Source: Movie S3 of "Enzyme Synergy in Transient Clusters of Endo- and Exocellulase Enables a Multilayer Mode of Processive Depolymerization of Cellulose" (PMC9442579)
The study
The authors use fast atomic force microscopy (AFM) in liquid at 35 °C to watch cellulases of the wood-degrading fungus Trichoderma reesei act on single crystalline cellulose fibres. The fibres come from the bacterium Acetobacter xylinum and lie on a flat graphite surface. There are no living cells in the movie.

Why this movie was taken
It tests one enzyme alone at a very high dose. Cel7A is an exocellulase, which cuts cellulose chains processively from their reducing end; 100 µL of buffer with Cel7A at 2 g/L was added. Single panel, tapping-mode AFM. Colour is height, not fluorescence: dark blue is low, through orange to white at 35 nm. One frame every 5 s (0.2 frames/s), 2 nm per pixel; the printed clock (h:min:s) runs from 00:00:00 to 00:19:55. Scale bar 200 nm. The legend gives the scan area as 100 × 180 nm, but the scale bar suggests roughly 1000 × 190 nm.

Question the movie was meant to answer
How does Cel7A alone, at high concentration, behave on a cellulose fibre, and how does the fibre change over time, if at all?

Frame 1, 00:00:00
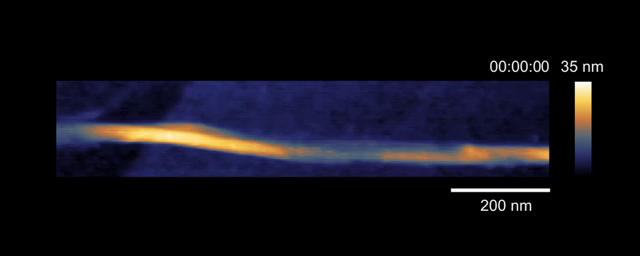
The system is one bacterial cellulose fibre, a bundle of parallel glucan chains packed into crystalline microfibrils, facing a single fungal enzyme. Cel7A carries a small binding module that grips the crystal surface and a catalytic domain whose tunnel threads one chain from its reducing end, releasing cellobiose as it advances. In other AFM work it moves a few nanometres per second and queues behind stalled molecules. At 2 g/L, tens of micromolar, enzyme should far outnumber accessible chain ends, so the experiment asks whether Cel7A alone can thin or open the fibre, or whether it runs short of starting points without an endocellulase to make new ends.

For now the fibre is continuous and smooth-sided. Its crest nears 30 nm along one stretch, sinks to roughly half that in the middle, then partly recovers, with a small raised knob. This relief probably reflects a twisting ribbon or overlapping microfibril bundles; a lower shoulder beside the tallest stretch supports bundling. The low stretch cannot be called digestion without an earlier frame. No particles of enzyme size, about 5 nm, stand out on the fibre, though a dense coat could look smooth. The slightly higher areas of the support may be adsorbed protein or a graphite terrace.

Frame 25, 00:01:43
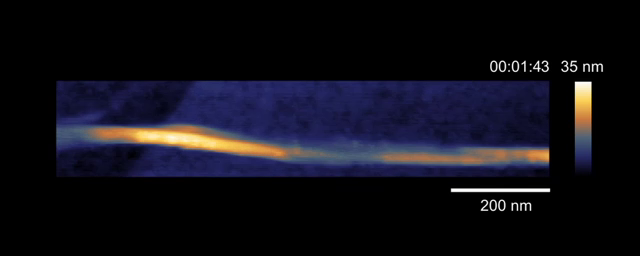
Cel7A has probably begun removing material from the fibre's surface, in a few places rather than along its whole length. The raised knob loses its height within about 30 s. The higher layer around it then fades and its edge draws back toward the nearby tall end, by very roughly 50 nm in all. Its outline keeps shifting, so an exact speed would be false precision, but a little under 1 nm/s fits many Cel7A molecules stripping chains layer by layer. The tallest stretch also loses a few tens of nanometres from its outer end, leaving a sharper step, and this edge retreats in the same direction. Bacterial cellulose chains lie parallel, so one-way retreat would suit an enzyme entering from reducing ends. A loose microfibril or protein clump shifting could also explain the knob.

The fibre remains continuous, and its low middle is little changed. Faint specks there come and go, possibly brief enzyme binding, though none can be followed. The knob was therefore not permanent relief of the fibre.

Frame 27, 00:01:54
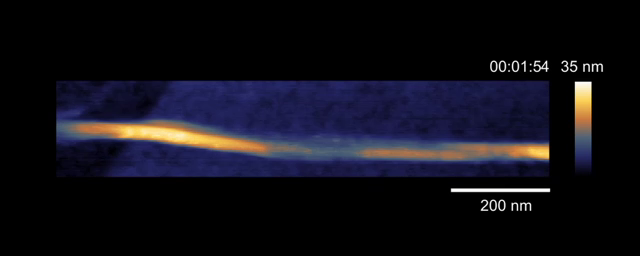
Cel7A makes no resolvable change to the fibre over these 11 s. The fibre and the edge in the graphite support are displaced together by roughly 40 nm, so this is the scan field shifting and not the enzyme pulling or sliding the cellulose. Measured against one another, the fibre's landmarks hold: the tallest stretch stays about 300 nm long between its two steps, its side shoulder persists, and the low middle keeps its length and height. The extra tall cellulose at the far end has mostly just come into view.

This is still compatible with slow stripping. At the tentative rate of just under 1 nm/s, an edge would retreat less than 10 nm here, too little to separate from its blurred boundary. The earlier retreat estimates should be treated cautiously unless they hold relative to fixed landmarks. A faint speck on the low middle remains uncertain as bound enzyme.

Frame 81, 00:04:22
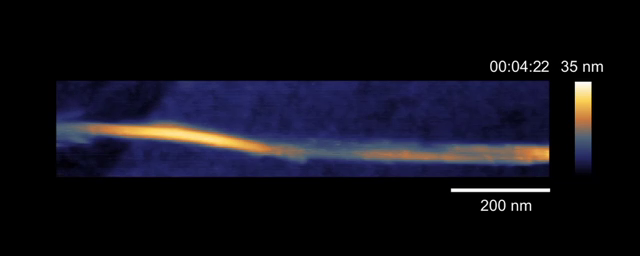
Cel7A, the only enzyme added, probably travels along the fibre in crowds. Two swellings slide one after the other along the same flank of the tallest stretch, both from the outer end toward the low middle, while the graphite stays still. The first forms at the outer step by 02:05 and covers about 200 nm by 03:05, at nearly 4 nm/s. The second gathers farther along from about 03:38 and reaches the inner end of the stretch by 04:16, at close to 5 nm/s. In other work high-speed AFM finds 3-7 nm/s for Cel7A (PMC8390518), so processive walking fits better than a fixed buckle, but swellings up to 6 nm above the crest must hold more than one enzyme, perhaps with loosened cellulose. Fainter bumps farther along the fibre mostly move the same way, as expected for one enzyme on parallel chains.

The passages remove little for their size. Behind the first, the fibre's cross-section falls by about a quarter near the outer end; behind the second, by some 12-13% in mid-stretch and under 10% at the inner end. The flank narrows by roughly 5-7 nm while most of the crest keeps its height, and the far bundle shows no measurable loss. So these crowds look mobile but barely digestive, and the tip may have helped remove the flank. The outer end also thins and frays.

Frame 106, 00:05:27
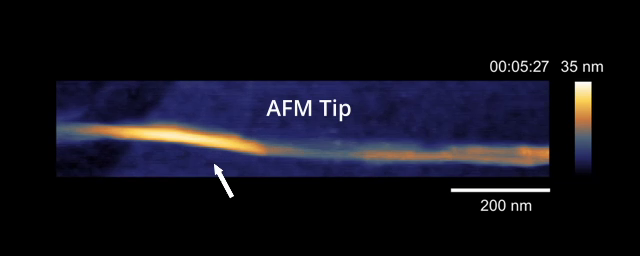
The second crowd, probably Cel7A sharing one track, leaves the tall stretch and crosses the low middle. Its bulge travels roughly 130 nm between 04:22 and 05:05, about 3 nm/s, while the inner end of the tall stretch stays put, so this is not scan drift. Behind it the low middle is narrower just beyond the tall stretch, with about 10% less cross-section there, but farther on no loss can be measured. A crowd that advances without leaving a clear trough is moving more than it is digesting. By 05:16 it is indistinct; whether the enzymes detached or dispersed cannot be seen.

Smaller bumps appear on the far bundle from 04:44, only 2-3 nm above its crest, small enough to be single Cel7A molecules or a few together. One creeps about 25 nm in half a minute and then starts to move faster, in the same direction as the crowds. Under this traffic the far bundle keeps its cross-section within a few per cent from 01:54 to 05:16, so Cel7A can slide on the crystal for minutes without visible thinning.

A small step also shifts the same way along the tall stretch's opposite shoulder from 05:05. The authors' "AFM Tip" label and arrow, which appear at 05:27, point to the scanning tip as a possible cause of change here, so I would not count this step as digestion. The core remains continuous.

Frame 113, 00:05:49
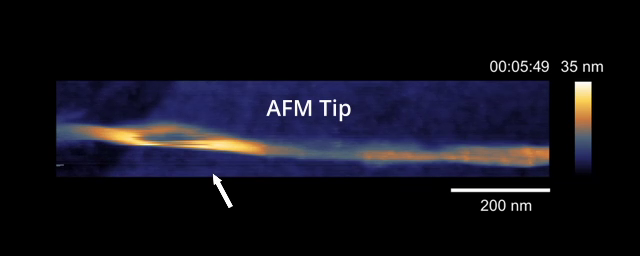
The tallest stretch of the cellulose fibre splits lengthwise, most likely because the scanning tip forces apart bundles that Cel7A may already have loosened. A thin cleft appears in the crest at 05:33, deepens by 05:38, and becomes an eye-shaped gap roughly 100 nm long at 05:44 and about 150 nm at 05:49. The two strands rejoin at both ends, and the strand nearer the arrow is bowed sideways, so the cellulose is mainly being displaced rather than consumed. Breaks along that strand at 05:49 suggest it is shifting under the tip during the scan.

The gap starts mid-crest and opens in both directions within seconds, unlike the one-way travel of the earlier crowds, and Cel7A is not known to cut across a crystal. Lateral contacts between microfibrils are a plausible weak seam. The authors' "AFM Tip" label and arrow probably mark this mechanical splitting, which also makes tip-assisted loss behind the earlier crowds hard to exclude. The low middle and far bundle keep their bulk, and a small bump slides on along the far bundle at about 5 nm/s, so enzyme traffic probably continues away from the split.

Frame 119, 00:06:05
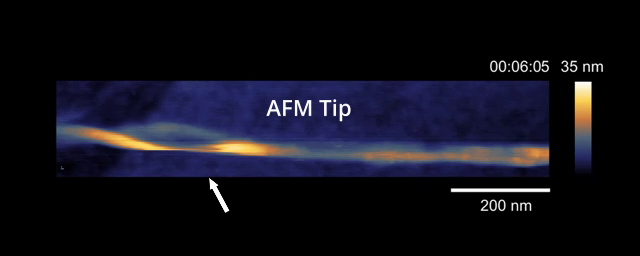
The cellulose fibre finishes splitting into two bundles in a fast step, then holds that shape, which again fits tip force better than digestion. Most of the change comes between 05:49 and 05:54. The strand farther from the arrow drops from about 20 to nearer 13 nm, probably because it settles toward the graphite once it loses its neighbour's support. The strand nearer the arrow becomes a thin, low bridge between two tall ends. At a few nanometres per second, Cel7A would advance only 10-20 nm in 5 s, too little to strip a bundle over 100 nm or more. The bridge's sharp, straight outer edge runs along the scan lines, so this strand is probably being pushed or skipped by the tip, and its apparent thinning need not be lost cellulose.

By 06:05 the gap spans roughly 200 nm, still joined at both ends, while the low middle is little changed. The split should expose inner crystal faces to Cel7A, and perhaps new chain ends if chains snapped, but no enzyme is resolved there yet.

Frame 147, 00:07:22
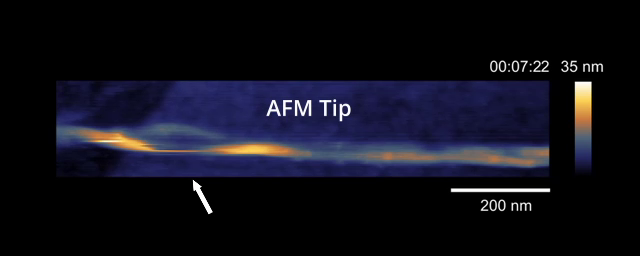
The strand of the fibre nearer the arrow stays attached but unstable: it refills and then thins again, which is movement under the tip rather than one-way digestion. Its bridge, thin at 06:05, is a continuous ridge more than 20 nm high by 06:27. Cel7A cannot rebuild cellulose, so most of the apparent loss at 06:05 was the strand shifting or being skipped, as suspected. From 06:44 it narrows again, and by 07:22 it is a hairline with abrupt line-by-line steps, now reaching the tall outer end too. The strand is probably slack and being pushed during the scan; weakening by Cel7A may contribute, but a break cannot be confirmed.

The strand across the gap keeps its bowed shape and height near 13 nm, so it has probably settled stably on the graphite. Despite its newly exposed inner face, it shows no clear stripping front in over a minute. The low middle also largely persists, suggesting that Cel7A's access to chain ends, not its abundance, limits attack.

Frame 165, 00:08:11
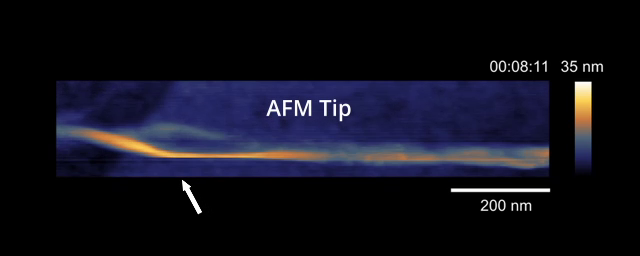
The strand of the fibre nearer the arrow becomes a continuous, straight ridge more than 20 nm high, so its hairline look at 07:22 was not a break. It starts to refill by 07:27, flickers for half a minute, thins once more to about 15 nm at 08:05 and is back near 24 nm at 08:11. A change of 8-9 nm between successive scans can only be movement: the strand has probably been pulled taut or settled where the tip no longer pushes it.

Meanwhile, the tall swelling at the inner end of the gap narrows and loses height on the side facing the other strand. The narrowing spreads gradually toward the low middle by very roughly 50-80 nm in 49 s, leaving a faint low shoulder. At 1-1.5 nm/s it is slower than the crowds that slid along the intact fibre at 3-5 nm/s, though stripping by Cel7A of the newly exposed face could still look like this. The split extending inward, or cellulose being drawn into the bridge as it tightens, explains it at least as well, so I would not assign this to the enzyme alone.

The other strand and the low middle hardly change, and no enzyme molecules are resolved.

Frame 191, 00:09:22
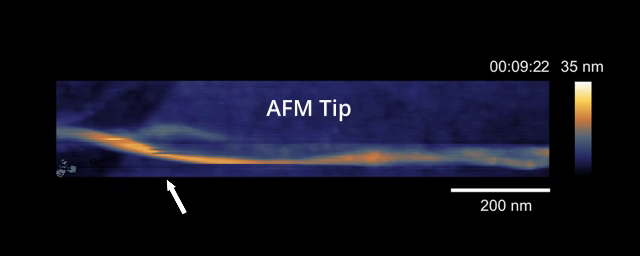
The split in the fibre probably keeps working inward, carrying a bulge along the low middle. The strand nearer the arrow stays continuous at about 20 nm or more, but the lowest point of its bow shifts toward the inner junction while its outer part becomes a longer slope. Ahead of it, a knob appears by 08:33 and moves roughly 50-60 nm away from the gap by 09:22, growing broader and taller. The settled strand and the graphite edge hold their places, so this is not drift.

The pace, just over 1 nm/s, is well below the 3-5 nm/s of the earlier enzyme crowds. The bow and knob move together, which points to the tip working slack cellulose along the seam, perhaps with Cel7A weakening contacts between bundles. Jagged scan lines where the strand meets its tall outer end suggest it is loose there.

Neither strand beside the gap shows clear net loss, but the far bundle does. Its cross-section was steady until the splitting began and is now nearly a third smaller, falling gradually and without a travelling front. Cel7A stripping many surface chains at once could do this. Its onset with the splitting, after minutes of enzyme traffic without loss, makes bundles shifting under the tip at least as likely.

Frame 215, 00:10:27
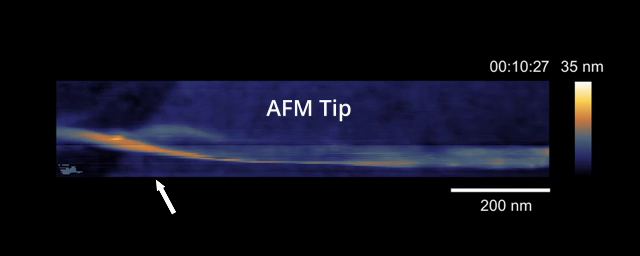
The split in the cellulose fibre probably runs inward through the low middle, and its latest step is too fast for Cel7A. The strand nearer the arrow thins from 09:33, and by 10:05-10:16 most of its inner part, over 250 nm, is missing or a trace. The bulge ahead first grows taller and creeps at about 1-1.5 nm/s, then its crest shifts by more than 100 nm between 10:05 and 10:16. Cel7A's few nanometres per second would cover only a fraction of that, so slack cellulose is probably being worked along the seam by the tip.

By 10:27 the strand is again a thin continuous ridge and the bulge has flattened. The missing stretch was therefore mostly displaced or skipped cellulose, not digested, though some loss is possible. Beside it, a broad, low band persists along the middle, probably the remaining bundle against the graphite. The settled strand still shows no stripping front. Cel7A may weaken contacts between bundles, but no bound enzyme is resolved.

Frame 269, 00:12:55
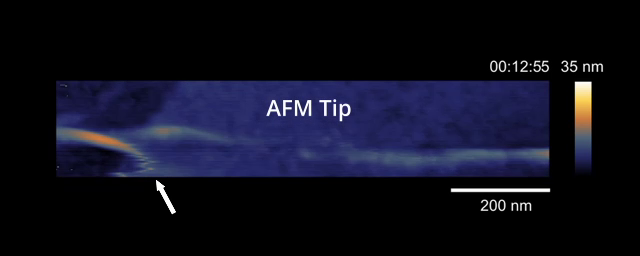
The tip probably strips a whole slack bundle off the side of the fibre nearer the arrow. Between 10:27 and 10:49 the far bundle loses over 40% of its cross-section: a lump appears at its outermost end at 10:33, then the flank behind it clears toward the far limit of the scan within about 20 s. That is far too fast for Cel7A walking at a few nanometres per second, so this cellulose was carried off rather than digested.

The strand beside the gap goes the same way. Its inner part is a trace by 10:49 and, unlike before, does not return as a ridge. From 11:49 the remaining stub bends away sharply and leaves the scan area in jagged, line-by-line steps, as expected of a slack bundle swept by the tip, either broken or looped out of view. The low middle also loses its band, mostly between 10:49 and 11:38.

One compact body on the remaining traces can be followed. It stands about 8 nm above the graphite, appears by 11:38, and from 12:00 to 12:55 moves nearly 70 nm inward at just over 1 nm/s, the direction of the early crowds. A Cel7A molecule or small cluster on residual chains would fit, though a nudged fragment could too. The settled strand persists, and a higher patch on it, fleeting at first, is present from about 12:30.

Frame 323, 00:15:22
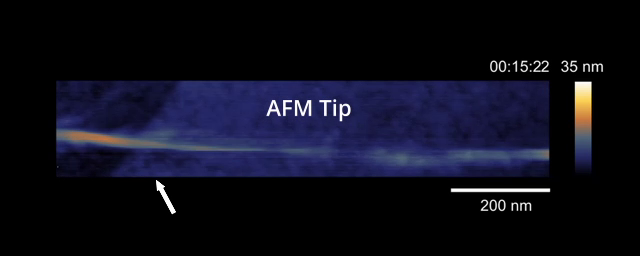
The fibre's strand nearer the arrow was displaced, not consumed: it leaves the scan area as a slack loop and is drawn back. At 13:16 it still curves out of view, by 14:05 a streaky thread runs toward the middle, and by 14:33 it is a nearly straight ridge. Cel7A cannot rejoin cellulose, so a return this fast is movement under the tip or release of slack. The ridge tapers out before it reaches the far bundle, so its inner end may be loose.

The settled strand now shows its first clear loss. Its higher patch travels inward about 50 nm from 12:55 to 13:44, near 1 nm/s, and the strand behind it drops from about 10 to 6 nm above the graphite. The slow, one-way advance with a lasting trough fits a crowd of Cel7A with loosened chains better than most events since the split. Most of the rest goes abruptly, between 14:55 and 15:16, leaving only a faint trace near the tall outer end. That final loss comes while the other strand lies alongside, so sweeping or bundling together explains it better than digestion. A brief bump there at 14:54 may be gathered cellulose.

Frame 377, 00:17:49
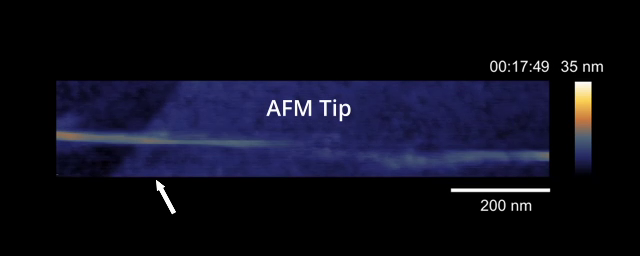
The remaining outer part of the fibre loses height and about a quarter of its bulk, probably because its bundles rearrange under the tip, with Cel7A perhaps stripping some of what the split left exposed. Most of the change falls between 15:44 and 16:11: the broad crest first rises about 3 nm at 15:49, then sharpens, and its highest part draws back outward by roughly 50 nm. The brief rise and the outward direction, opposite to the earlier enzyme crowds, favour displacement over processive digestion. The crest does not recover by 17:49, unlike the strand that earlier vanished and returned, so the cellulose has left this place by one route or the other.

A small bump appears on this thinned end at 16:33, and one lies roughly 100 nm farther inward by 17:22. If it is the same bump, 2-4 nm/s in the usual inward direction would suit a crowd of Cel7A, but thin parallel strands appear beside it at 17:00, so shifting bundles fit too.

The strand beyond straightens and its inner end fades, leaving specks in the gap. The far bundle loses little more, so change is now confined to the outer part.

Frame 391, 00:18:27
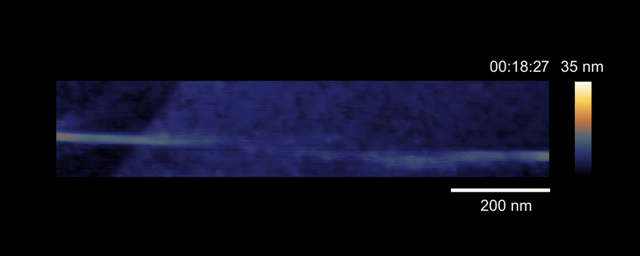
The fibre's outer remnant loses its thin inner end in one step, almost certainly because a slack strand is swept aside or skipped by the tip. Between 17:49 and 18:16 the strand's visible end only wavers and draws outward by a few tens of nanometres, about 1 nm/s. Then, between two successive scans at 18:16 and 18:22, roughly 100 nm of it disappears. That is at least 20 nm/s, several times the speed of Cel7A in other AFM work, so displacement or detachment fits and processive digestion does not. In the same step the rest of the remnant also drops by 1-2 nm, as if its support or its contact with the tip changed all at once.

The direction matters too: the end retreats outward, against the inward travel of the early enzyme crowds. Cel7A may have weakened the strand beforehand, but nothing here shows it. The authors' tip label is still present at 18:16 and gone at 18:22, when the loose strand is no longer there to be dragged.

The crest near the graphite edge flickers in height but is lower by 18:27. Because earlier strands returned, this loss is not yet proven permanent. The far bundle hardly changes, and faint specks persist in the widened gap.

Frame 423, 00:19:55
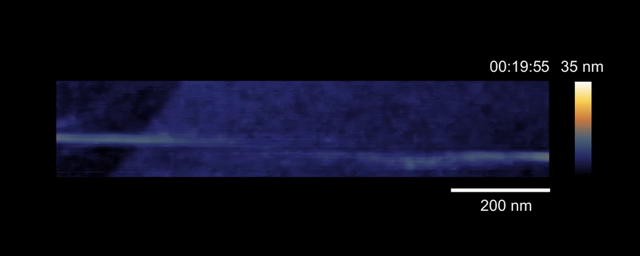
Cel7A may be thinning what is left of the outer remnant of the fibre, which loses height without a clear front. Its crest at the scan's outer limit falls from about 16 nm to 13 nm, nearly all of it after 19:16 and most within 20 s. Many enzymes stripping surface chains could do this, but a taller part withdrawing beyond the scan, or the strand settling, would look the same, and the quick fall favours these.

The remnant's inner end fluctuates without clear net retreat: a faint thread reaches into the gap at 18:54 and fades again, so part of the thread lost earlier is probably still there, too slack to be traced. The far bundle keeps its course and its present bulk, roughly a third of what it was before the split.

After 20 minutes the middle is reduced to traces and both ends persist as low bundles. Even a very high dose of Cel7A alone has not dissolved the fibre. Directional sliding, at a few nanometres per second on the intact fibre, remains the best evidence of enzyme action, and it removed little. The large losses came after the splitting began and owe much to the tip, so the total digested cannot be read from the missing cellulose.

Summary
Cel7A threads single glucan chains from their reducing ends and, in other AFM work, moves at 3-7 nm/s (PMC8390518). Here it faces one bacterial fibre made of several bundles, continuous and up to about 30 nm high at 00:00:00. From about 02:05 to 05:11 two swellings, probably crowds of Cel7A, slide along one flank at 3-5 nm/s, and smaller bumps mostly move the same way along the rest of the fibre. They remove some of the flank, up to about a quarter of the cross-section near the outer end but little farther in, and the far bundle does not change. From 05:33 the crest splits lengthwise within seconds, probably under the tip. The strand nearer the arrow then bows, vanishes and returns (00:08:11, 00:14:33), so it was displaced rather than digested. The far bundle thins gradually after the split and loses over 40% of what is left between 10:27 and 10:49. The settled strand is gone by 15:22, and the outer remnant's thin end disappears in one scan at 18:22. At 00:19:55 low bundles remain at both ends, with traces between.

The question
The movie answers this largely. Cel7A alone, at very high dose, moves along the fibre in one direction, as small bumps and a few larger mobile crowds, but digests little. The authors' legend likewise calls the larger bodies mobile but non- or barely active. Before the split the fibre loses roughly a tenth of its visible volume, mostly at its outer end, while the far bundle stays constant within a few per cent from 01:54 to 05:16. About four fifths of the starting volume has left the view by the end, but nearly all of that follows the splitting. The authors mark the tip from 05:27 to 18:16 and blame it for the removal near 07:00, so missing cellulose is not a measure of digestion. For comparison, in the study's movie of Cel7A alone at low dose the plotted volume falls by only about a quarter in 2 h. Single enzymes are at the edge of what 2 nm pixels and 5 s frames can show, and there is no enzyme-free control here.

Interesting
First, crowds travel at the speed of single enzymes yet leave little lasting trough (00:02:05-00:05:11). They may be Cel7A molecules sharing tracks, most of them not cutting productively, perhaps with loosened chains. Confidence is good for the motion and moderate for what they are; labelled enzyme imaged together with AFM, or a catalytically inactive Cel7A, would test this.

Second, the fibre splits along its length rather than across it (00:05:33-00:06:05). Contacts between bundles may be a weak seam that Cel7A loosens. I am confident of the split, but not of the enzyme's part. The same scan on buffer-only and inactive-enzyme fibres, at several tip forces, would separate them.

Third, the far bundle carried sliding bumps for over three minutes without measurable loss, and began to thin only once the splitting started. Accessible chain ends, rather than enzyme supply, may limit attack, though stalled enzyme or product inhibition could too; the later thinning could be digestion of loosened bundles or tip damage. Confidence is moderate for the first part and low for the second; adding an endocellulase, or β-glucosidase to remove cellobiose, would discriminate.

